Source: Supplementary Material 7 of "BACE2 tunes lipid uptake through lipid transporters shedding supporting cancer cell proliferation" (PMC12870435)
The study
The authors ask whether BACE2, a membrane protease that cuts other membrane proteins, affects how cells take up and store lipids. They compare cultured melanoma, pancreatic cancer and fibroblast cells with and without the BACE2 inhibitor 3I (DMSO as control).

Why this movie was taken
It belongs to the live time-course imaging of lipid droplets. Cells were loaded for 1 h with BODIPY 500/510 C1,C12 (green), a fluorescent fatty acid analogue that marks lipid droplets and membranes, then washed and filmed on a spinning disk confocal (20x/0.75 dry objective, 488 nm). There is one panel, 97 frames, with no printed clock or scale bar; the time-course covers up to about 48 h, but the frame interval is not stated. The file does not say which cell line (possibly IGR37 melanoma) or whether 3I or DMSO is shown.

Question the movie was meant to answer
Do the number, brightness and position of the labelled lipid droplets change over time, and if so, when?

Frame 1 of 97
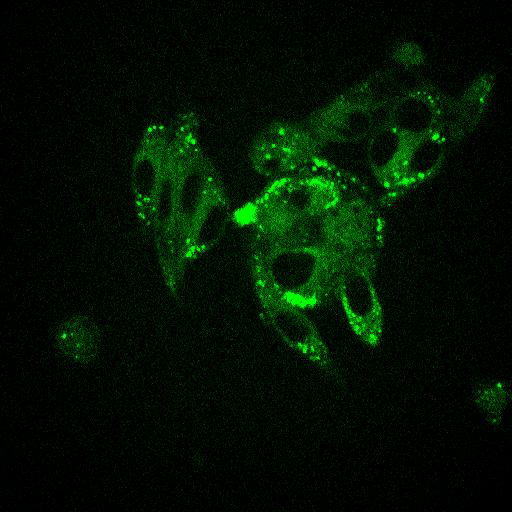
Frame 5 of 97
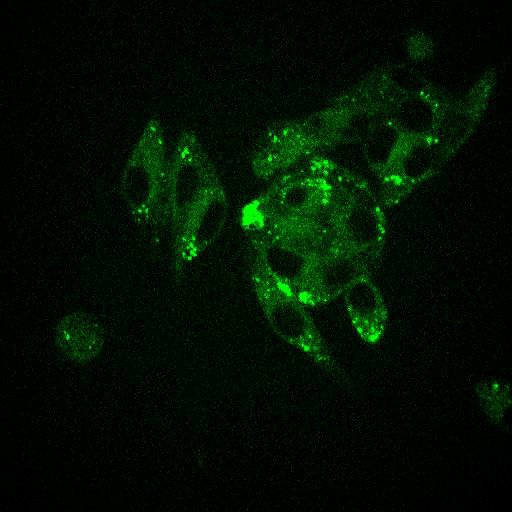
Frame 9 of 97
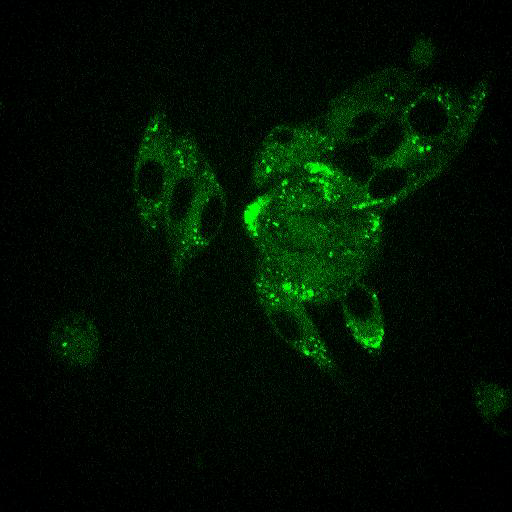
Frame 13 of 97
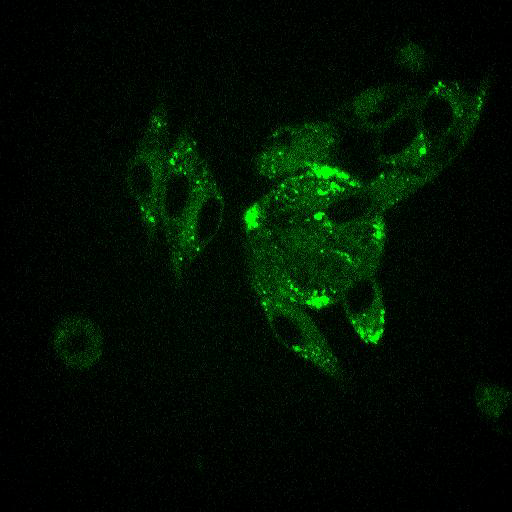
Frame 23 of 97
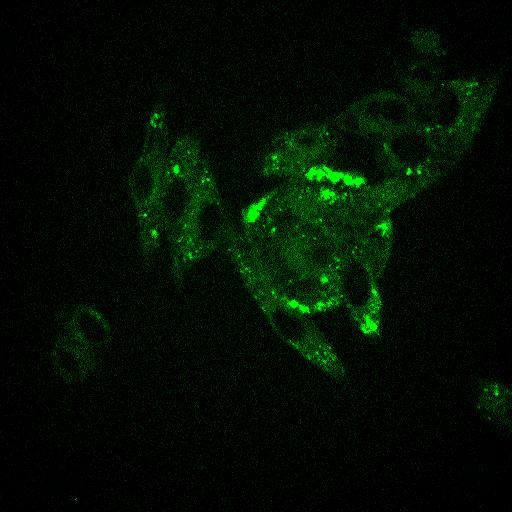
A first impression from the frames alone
A single trackable cell loses nearly all its droplets hours before it divides. Frames: the tail holds many bright puncta in frames 1-17, fewer by 23-33, and the cell is almost entirely diffuse by about 42-50. It rounds and splits around 77-80 into diffuse daughters. Its nuclear shadow is sharp in many of these frames, so focus loss explains this depletion less well than the field-wide fall, and the loss cannot be dilution by division because it comes first. Established: lipid stores can be mobilised by lipases or lipophagy for membranes and energy. Inference: depletion may be linked to cell-cycle progress, or this cell may simply have higher lipase activity or have lost droplets to the adjacent cluster knot.

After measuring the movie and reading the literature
Cell loses labelled fat droplets, division link unsupported
One cancer cell really does lose nearly all its bright, fluorescently labelled fat droplets well before it divides, but two cells in the companion movie that were not seen to divide lost theirs too, so the movies give no reason to tie the loss to division.

What the movie cannot decide comes first. It is a single optical plane with no cell-cycle marker, no lipase inhibitor and no stated treatment. The main field also offers no isolated non-dividing cell to compare with, so the controls come from the companion movie, which may have been treated differently.

The observation itself holds for the one cell named. The cell below the cluster can be followed from frame 1 until it rounds at 77 and divides by 78-80. Its tail starts full of bright droplets. Droplet signal per area falls from 3.58 to 0.22 by frames 43-48 and to 0.09 by 73-76, with a half-life near 12.5 frames. Diffuse signal falls by only about a quarter. Faint grains do remain, and counts that include them hardly change, so it is the bright droplets that go. As the loss comes first, division did not dilute them.

The proposed link to the cell cycle is not supported. In the companion movie one large droplet-rich cell empties (half-life about 21 frames) and then divides. Two others also empty, with half-lives of about 5 and 18 frames, yet show a single nucleus to about frame 94 and 97. So 2 of 2 dividing and 2 of 2 cells not seen to divide lose their droplets, and the rates overlap. That is a small sample, and an unseen or arrested cycle in the two controls cannot be ruled out.

One cell goes against simple one-way loss. An isolated cell at lower left loses its puncta by the time it divides near frame 22, then shows them again at the original level by frames 37-40 without new dye. Droplets leaving and re-entering the plane would do this, so focus remains a real rival, though the target shows no return. The target also lost far more than its field (97% against 42%), which I cannot explain. The bright knot beside it mostly dims while the tail empties, which argues against transfer, but its pixels saturate.

The best reading is turnover of a one-hour pulse of labelled fatty acid at rates that differ between cells. That lipases do this is inferred.

The source paper reports droplet breakdown over 12-48 h of BACE2 inhibition, citing these movies, and plots it for IGR37; an ATGL inhibitor restores droplets. No figure opened aligns single cells to mitosis. The nearest other work opened, in NIH 3T3 cells, reports droplets changing with S phase and before division. What is new here is only a few single-cell decay rates.

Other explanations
1) Cell-cycle-linked consumption before division (about 7%). For: 2 of 2 tracked droplet-rich dividing cells deplete first, and the lower-left cell also falls before dividing. Against: 2 of 2 cells with no division seen also deplete. These could have been cycling and arrested, or divided outside the film, so this weakens rather than kills the idea. No cell-cycle marker exists.
2) Droplets moved to another plane or out of the tail (about 13%). For: single plane, dry 20x lens; the lower-left cell's puncta vanish and return; nuclear-edge gradient is lower after frame 54 (6-9) than at some earlier frames (16-21), though it was also low at frame 9 (6.9) when puncta were bright. Against: nucleus outlined and diffuse tail visible throughout; no reappearance in 30 frames.
3) Transfer to the adjoining cluster knot (about 6%). Against: bright-pixel sum there goes from 47,800 to 20,400 by 51-55, and the knot stays with the cluster when the nucleus leaves. For or unresolved: it rises briefly at 61-65 (37,400), the window contains other cells, and saturated pixels hide gains.
4) Bleaching as main cause (about 4%). Against: target diffuse -27% against droplet -97%; bright aggregates persist; movie 8 diffuse rises. Some bleaching in the main movie is likely.

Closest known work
Nearest: PMC12870435 (source; opened, passages and figures): same droplet loss, as a population result under 3I; left as new is only the per-cell course and its spread in rate. PMC6469922 (opened, passages): NIH 3T3 droplets more numerous and dispersed in S phase, perinuclear otherwise, polarised before division; same theme of droplets and cell cycle, but synchronised cells and no near-complete loss of a fatty-acid label. PMC11721518 (opened, passages): ATGL lipolysis in starved cells, with BODIPY-C12 in a chromatography assay; same dye class and process, no division. PMC5739538 and PMC4849650 (search listing only; not opened): ATGL droplet breakdown in cancer cells; live BODIPY-C12 tracking.

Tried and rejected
Low-threshold and relative-contrast spot counts barely changed in the target and speak against total loss; reported as such. Transfer to the knot and bleaching were tested. Fixed mask for the teardrop cell was replaced by tracked masks of three sizes, with the same half-life. The round neighbour was added as a second non-dividing cell. In the main field, the egg-shaped cell and upper-left group merge or cannot be assigned, so no same-field non-dividing control could be made. The lower-left cell was kept as a counter-example, not used for rates.

